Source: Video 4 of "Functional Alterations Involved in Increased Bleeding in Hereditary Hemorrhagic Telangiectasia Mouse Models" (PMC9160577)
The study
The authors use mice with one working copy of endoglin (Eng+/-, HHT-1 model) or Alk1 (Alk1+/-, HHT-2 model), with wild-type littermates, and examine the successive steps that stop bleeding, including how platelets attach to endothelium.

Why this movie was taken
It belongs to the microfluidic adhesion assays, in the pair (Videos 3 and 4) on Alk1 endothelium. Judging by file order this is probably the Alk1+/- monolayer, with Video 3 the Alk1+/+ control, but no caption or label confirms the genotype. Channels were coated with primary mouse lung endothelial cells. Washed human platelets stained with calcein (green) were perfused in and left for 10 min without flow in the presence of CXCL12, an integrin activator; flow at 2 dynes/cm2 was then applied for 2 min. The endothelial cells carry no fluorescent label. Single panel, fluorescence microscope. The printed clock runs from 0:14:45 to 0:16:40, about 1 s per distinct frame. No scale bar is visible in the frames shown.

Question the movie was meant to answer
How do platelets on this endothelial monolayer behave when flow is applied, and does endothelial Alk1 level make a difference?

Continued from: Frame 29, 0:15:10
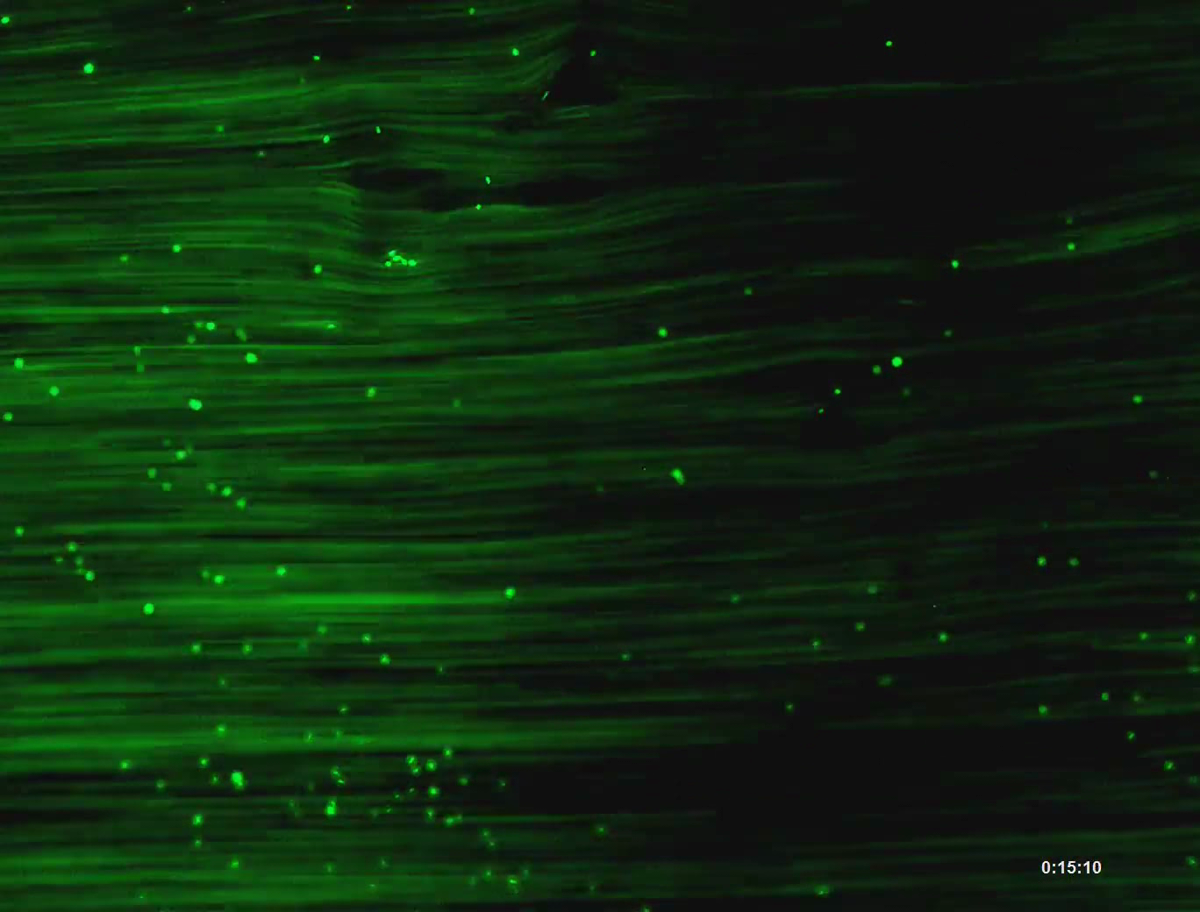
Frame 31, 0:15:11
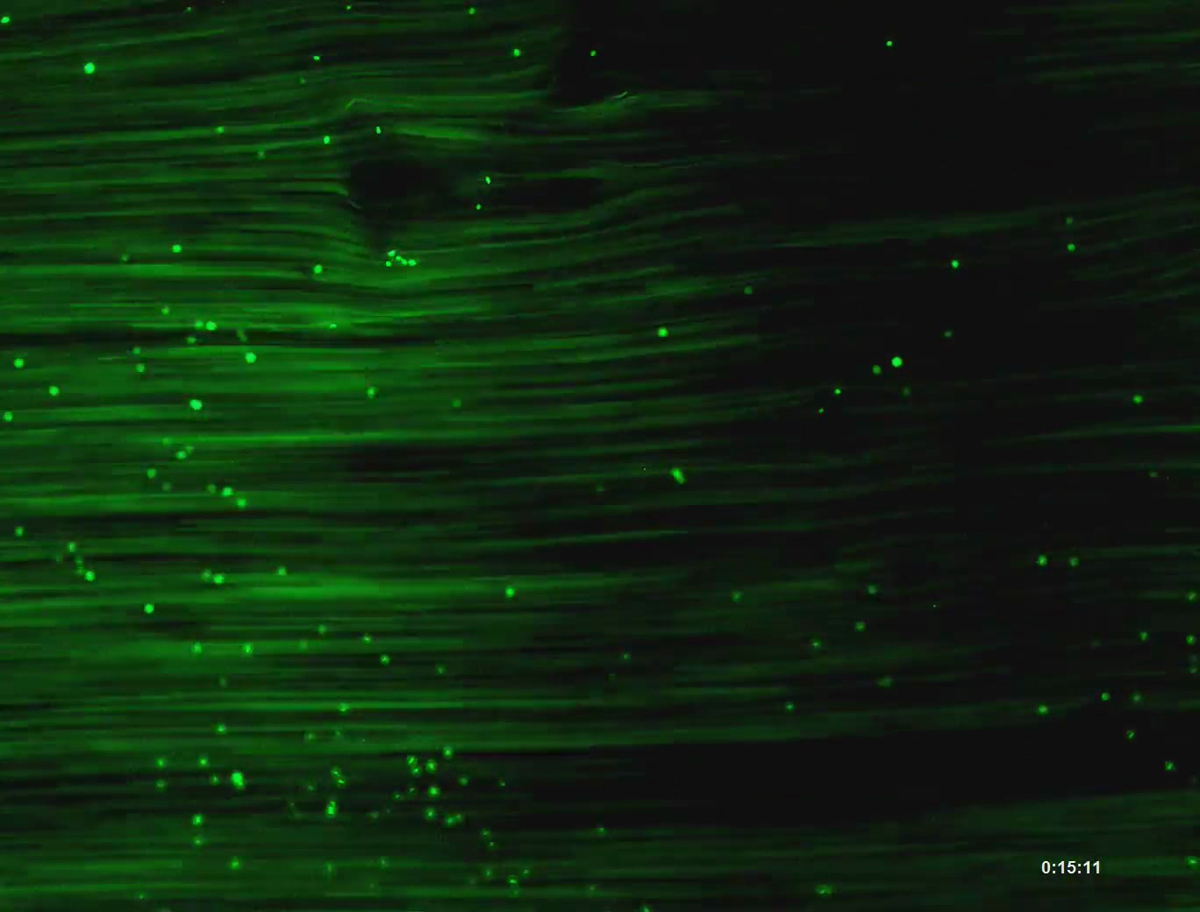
Bound platelets keep their grip while weakly held ones move on, showing that stopping and adhering are different states. The new dot I flagged upstream of the lower group has vanished, and a similar platelet now sits a few body widths directly downstream. The simplest reading is one platelet that let go and was caught again, although separate loss and capture would look the same. Such a hop probably means too few bonds to carry the load.

The oblique platelet at the upper pocket's edge has also gone, and short curved streaks there and above the main obstacle suggest platelets slowing as they are carried around raised surfaces. Its stop was therefore a pause, not adhesion.

Nearly all other attached platelets are fixed, and the small cluster keeps five members. Free-platelet streaks have thinned in the upper right, so traffic is uneven rather than steadily advancing; attachment does not follow that change, as expected if the bound platelets are a stable population.

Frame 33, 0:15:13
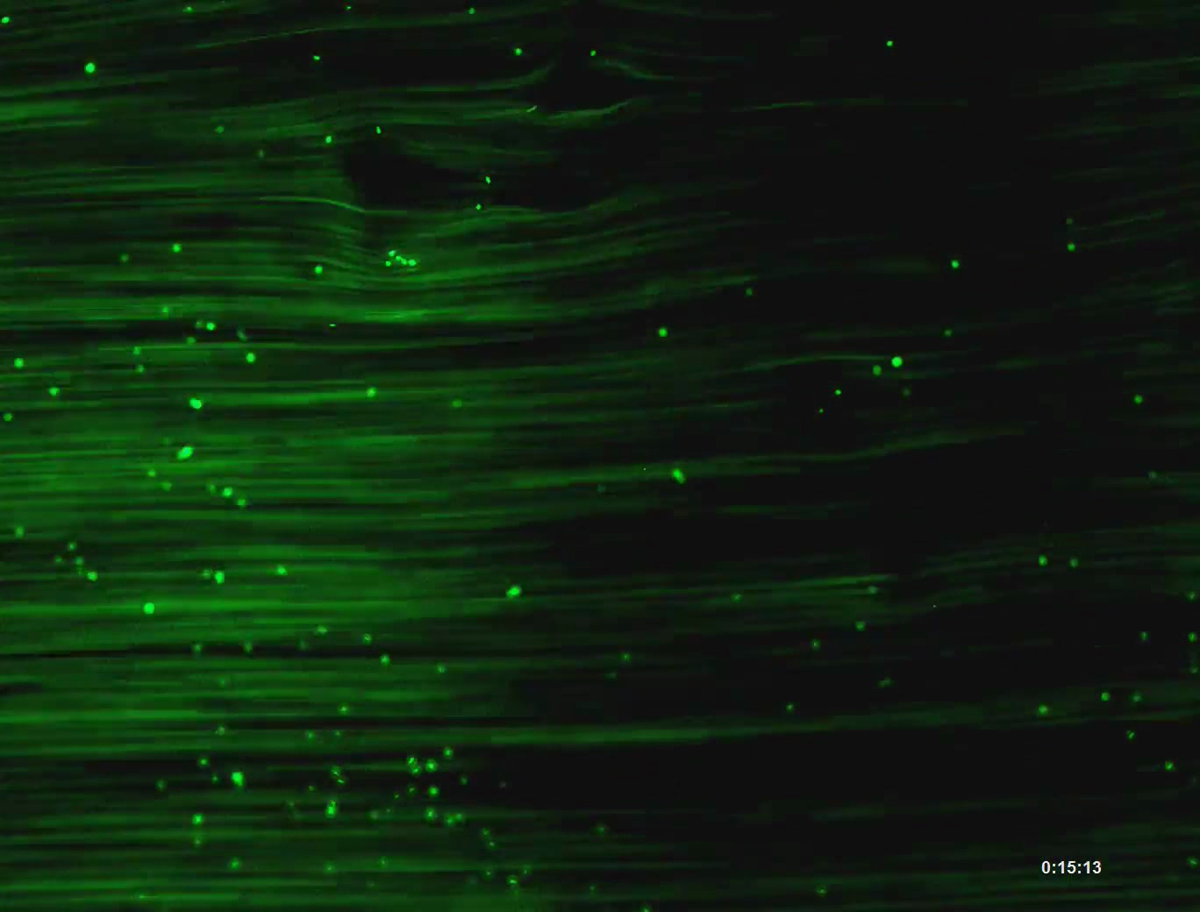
Bound platelets now seem to act as landing sites for others, while the endothelium between them gains almost nothing. In the final second, a close pair in the left group becomes one larger, brighter oblique body, and a lone attached platelet nearer the middle becomes bigger and elongated. The likeliest reading is that passing platelets caught on those already held, probably through activated αIIbβ3 bridged by fibrinogen or VWF, though the receptors are not shown. Each change has lasted only one frame, so a platelet pausing over another remains possible; the two members of the pair could also have shifted together, although that alone would not easily explain the brightness.

Loss continues at a low rate: one platelet at the left edge of the lower group leaves while its close neighbours stay. The five-member cluster is unchanged. Traffic has thinned in the upper left, yet attached platelets there hold, again separating stable adhesion from supply.

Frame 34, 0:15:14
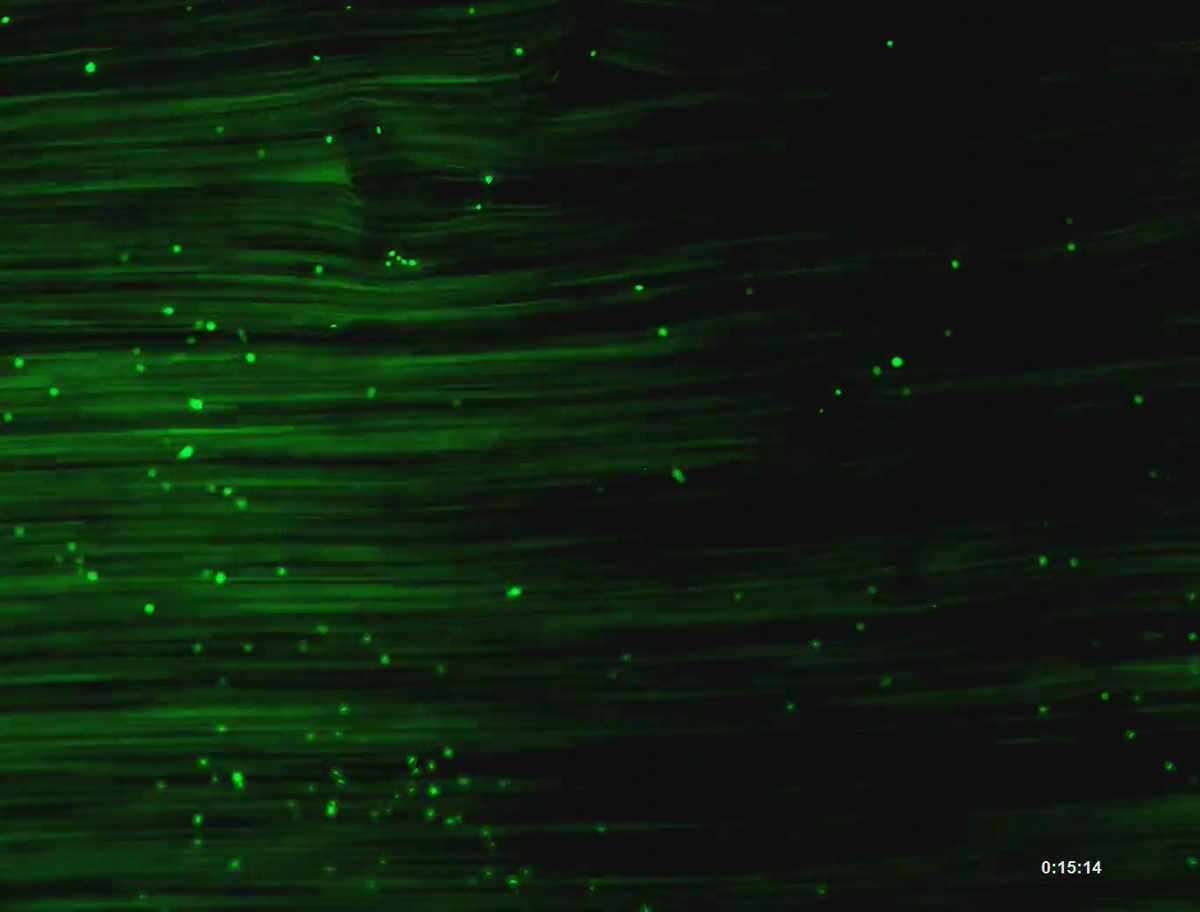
Platelet-on-platelet capture is gaining support: the enlarged oblique body in the left group and the elongated one nearer the middle both keep their new shapes into 0:15:14, so neither was just a platelet passing over another. One more second is still short, and the left body could yet be two neighbours pulled together.

Two other attached platelets, one above the left group and one in the main obstacle's wake, now look brighter and larger. Each may have gained a partner, though neither change has yet lasted. A bright new dot also sits on open endothelium downstream of the small cluster, where no platelet was held a second earlier; it could be a fresh catch or only a pause.

The other attached platelets, including the five-member cluster, hold almost without exception. Passing platelets' streaks stop abruptly at the main obstacle's upstream face, as expected if fluid slows or is diverted there, yet no platelets accumulate on it. Low-speed fluid alone therefore does not appear sufficient for adhesion.

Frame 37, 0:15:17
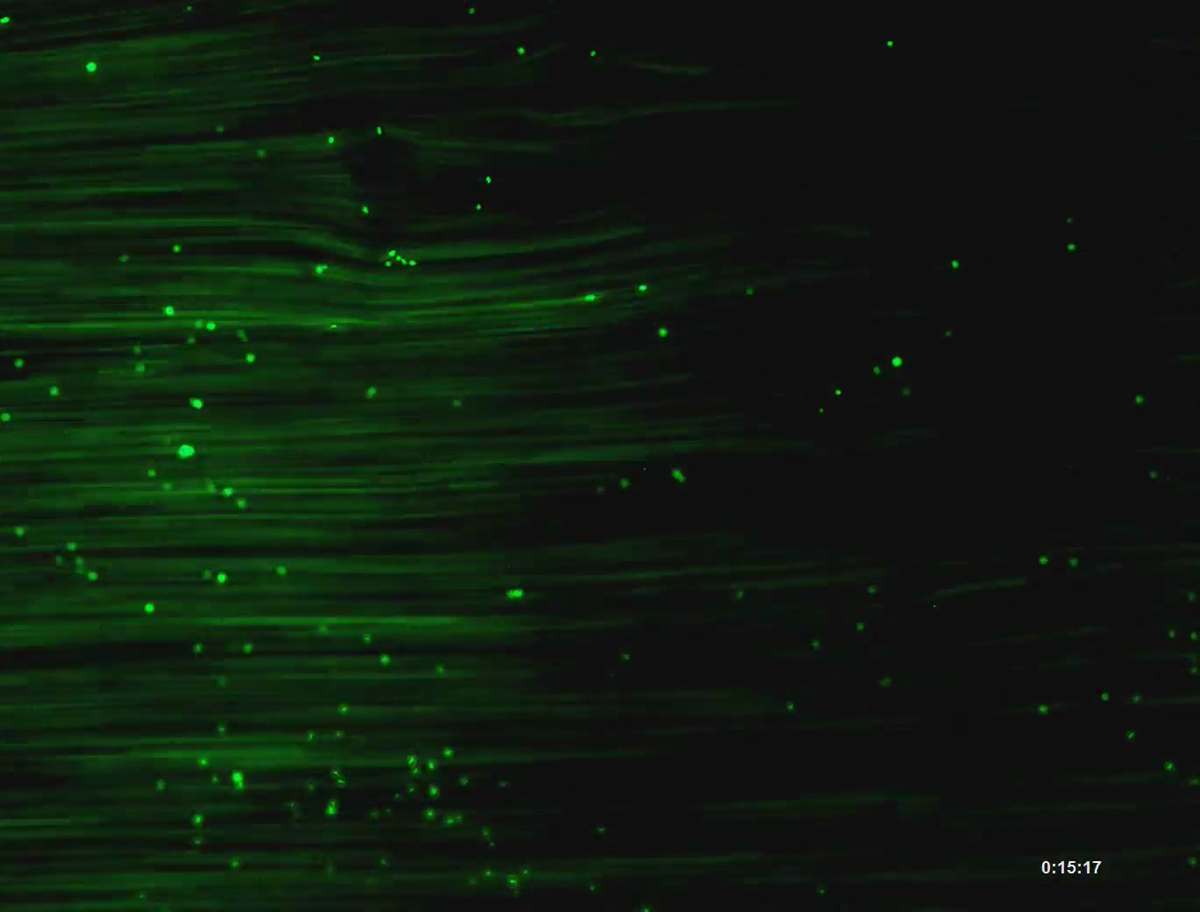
The endothelium itself is now catching platelets, so my claim that it gains almost nothing between bound platelets was too strong. The bright newcomer downstream of the small cluster stays through 0:15:17 with only a slight creep. Another platelet stops a few body widths upstream of it and lasts about a second, while two more, one near a pair at mid-field and one near the right edge, hold for about two. Their separation from neighbours favours direct endothelial contacts.

Platelet pairs are also adjusting under drag. The elongated body near the middle swings into line with flow and appears two-lobed, supporting a doublet; the oblique body in the left group becomes larger and rounder in the last second, perhaps by gaining a member. The brightening in the obstacle's wake fades, so that gain did not last.

One platelet creeps around the obstacle's flank across the main flow direction, probably carried by slow diverted fluid with weak contacts. Losses remain few as traffic thins.

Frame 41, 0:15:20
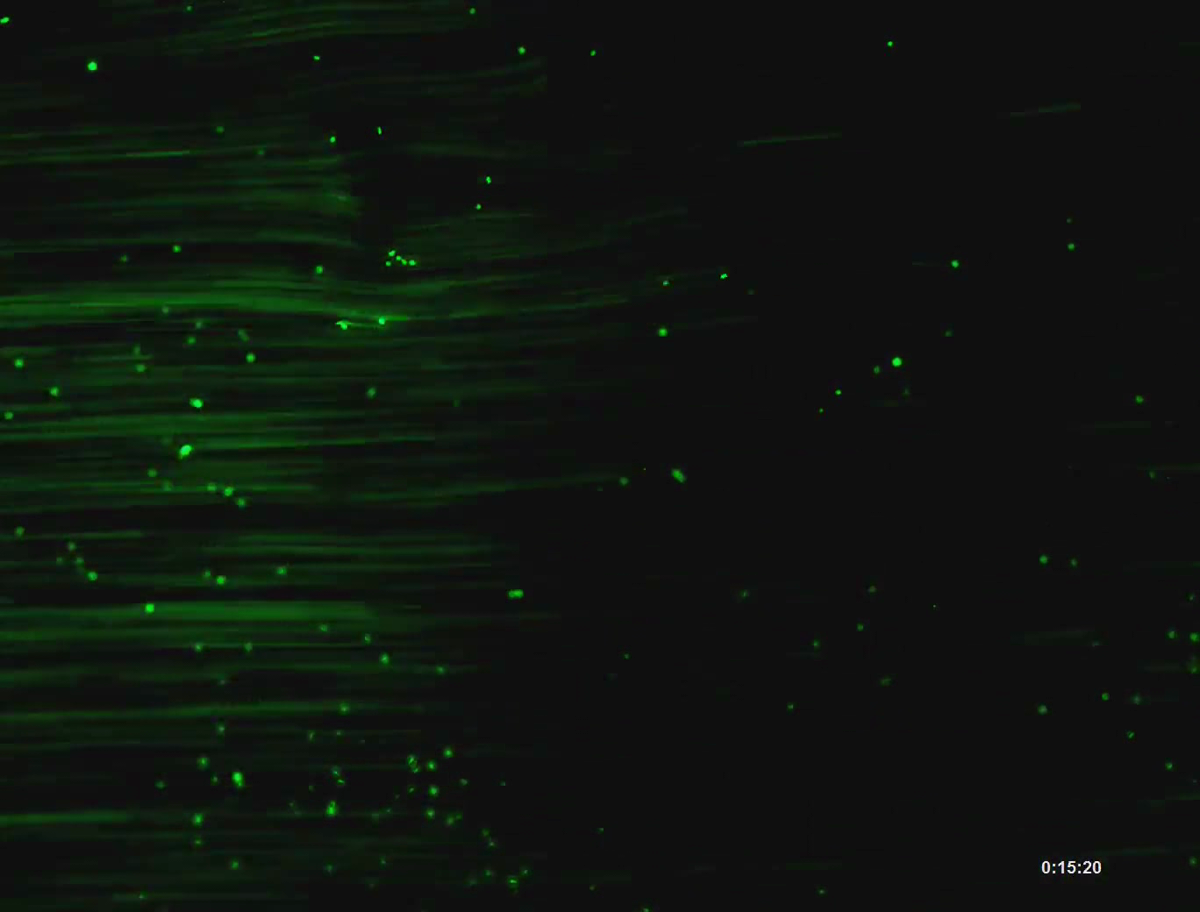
Losses from platelet pairs now outpace captures, suggesting that recently joined platelets hold weakly. The large body in the left group keeps its size until 0:15:19, then shrinks to its earlier oblique shape, and two bright spots above it drop out by 0:15:18, leaving dimmer neighbours. The spot upstream of the small cluster also loses a lobe, while the mid-field doublet and five-member cluster hold.

The two arrivals downstream of that cluster move together in uneven steps, large, small, then moderate, keeping nearly constant spacing. This weakens my view that they were separately anchored to endothelium; they may share a strand of VWF, fibrinogen or cell membrane, though nothing shows one. A new platelet below the cluster holds from 0:15:18, beside another whose brightening is only momentary so far.

The platelet creeping around the main obstacle moves farther across flow and then leaves, confirming weak attachment. Older attached platelets mostly stay as traffic thins.

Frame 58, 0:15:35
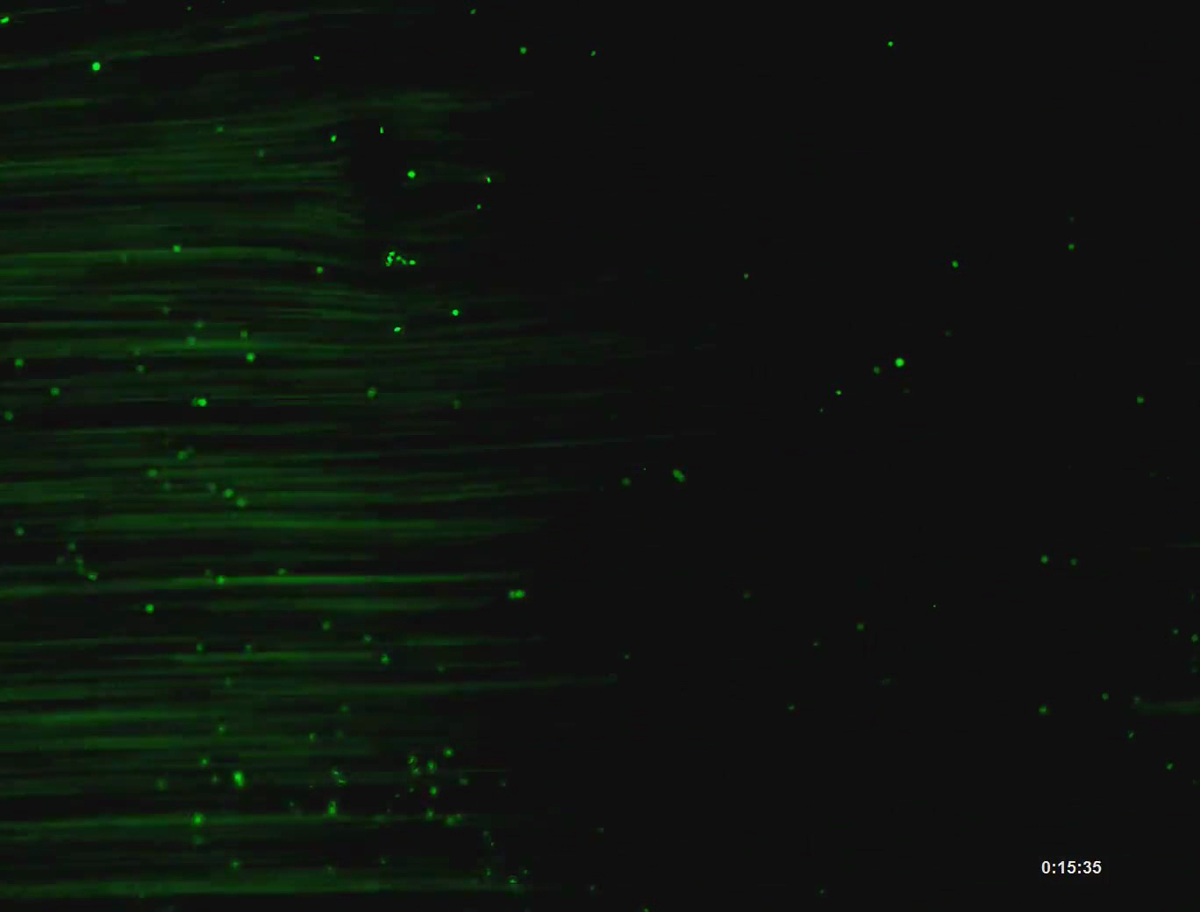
Older platelets mostly keep their bonds, and new captures sort into brief and durable ones. In the left group, the large oblique body has shed its bright partner by 0:15:21, leaving two dim platelets; a bright newcomer nearby holds from 0:15:26 but is gone at 0:15:32. In contrast, a bright platelet stops in the sheltered lee of the main obstacle at 0:15:21 and stays to 0:15:35, where lower drag probably gives integrin bonds time to multiply.

The small cluster gains a sixth member at 0:15:27, wedged between two platelets at its upstream end, and none of its earlier members is lost. Having grown from three at 0:15:03, it is a small aggregate that builds slowly, so platelet-to-platelet links can last.

Two sliding platelets become firm. One below the cluster slides several body widths downstream, then stays put from 0:15:25. Of the two travelling companions, the downstream one disappears by 0:15:21, while the other apparently slides on for about a dozen body widths and stops by 0:15:24 beside a faint attached platelet. A bright mid-field platelet leaves by 0:15:25, while the mid-field doublet persists.

The streaks' downstream limit barely moves despite continuing flow, so my "advancing front" was probably a visibility limit. An Alk1 effect cannot be judged here.

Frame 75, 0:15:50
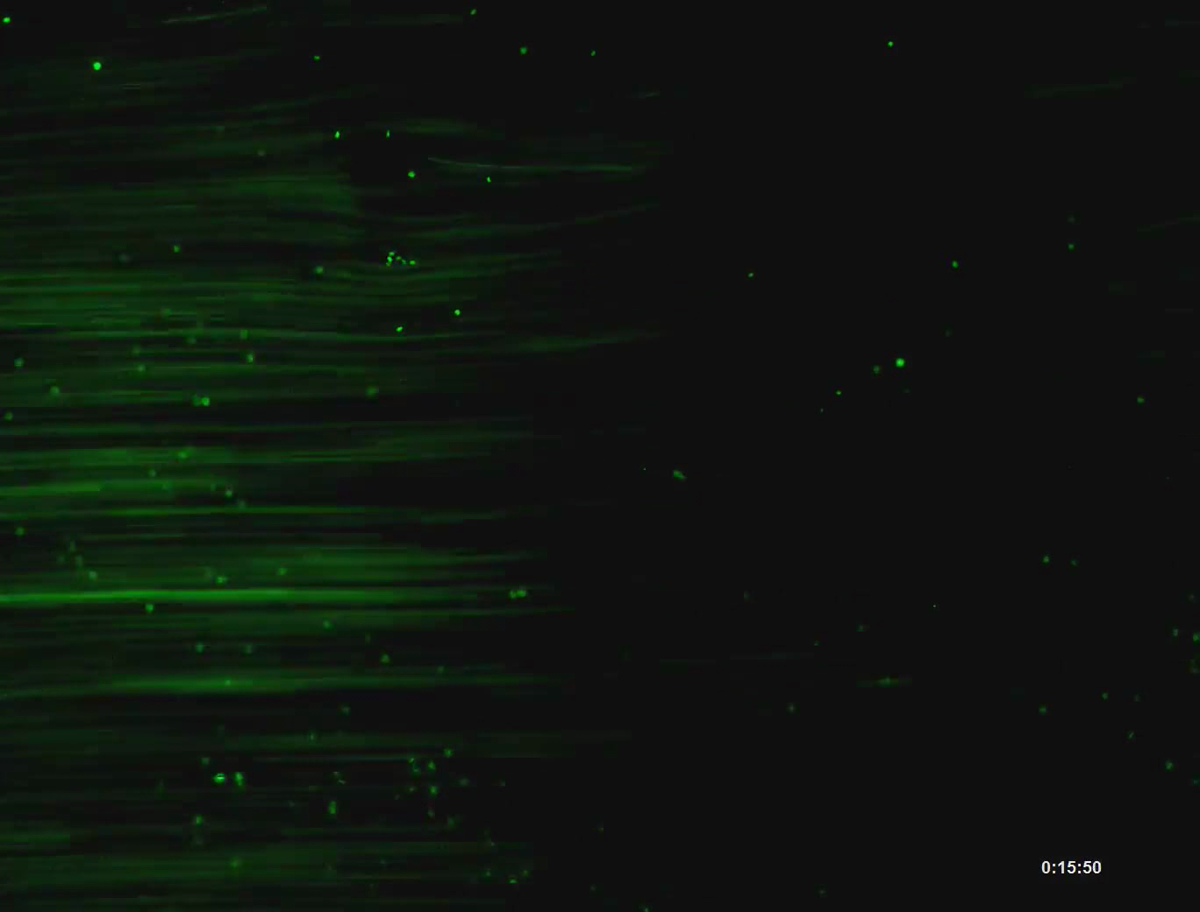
Adhesion has become a nearly steady state: the platelets that remain hold under continuing shear, and gains and losses are few. The small cluster and both mid-field doublets persist. Several faint single platelets leave, including one just upstream of the mid-field oblique doublet by 0:15:40 and another near the sheltered pocket by 0:15:47. A bright newcomer lodges beside an attached platelet in the lower group by 0:15:45 and stays through 0:15:50, probably a capture helped by its neighbour, though direct endothelial contact is possible.

Bonds still yield in small steps. A lone platelet right of mid-field shifts about a body width downstream between 0:15:43 and 0:15:45, then stops, consistent with rear bonds failing while new ones catch. Many other attached platelets dim without moving, so photobleaching or calcein loss is likelier than detachment.

Faint streaks also cross the right half, supporting a visibility limit rather than an advancing front. Traffic fluctuates, so my "thinning" was not a lasting trend.

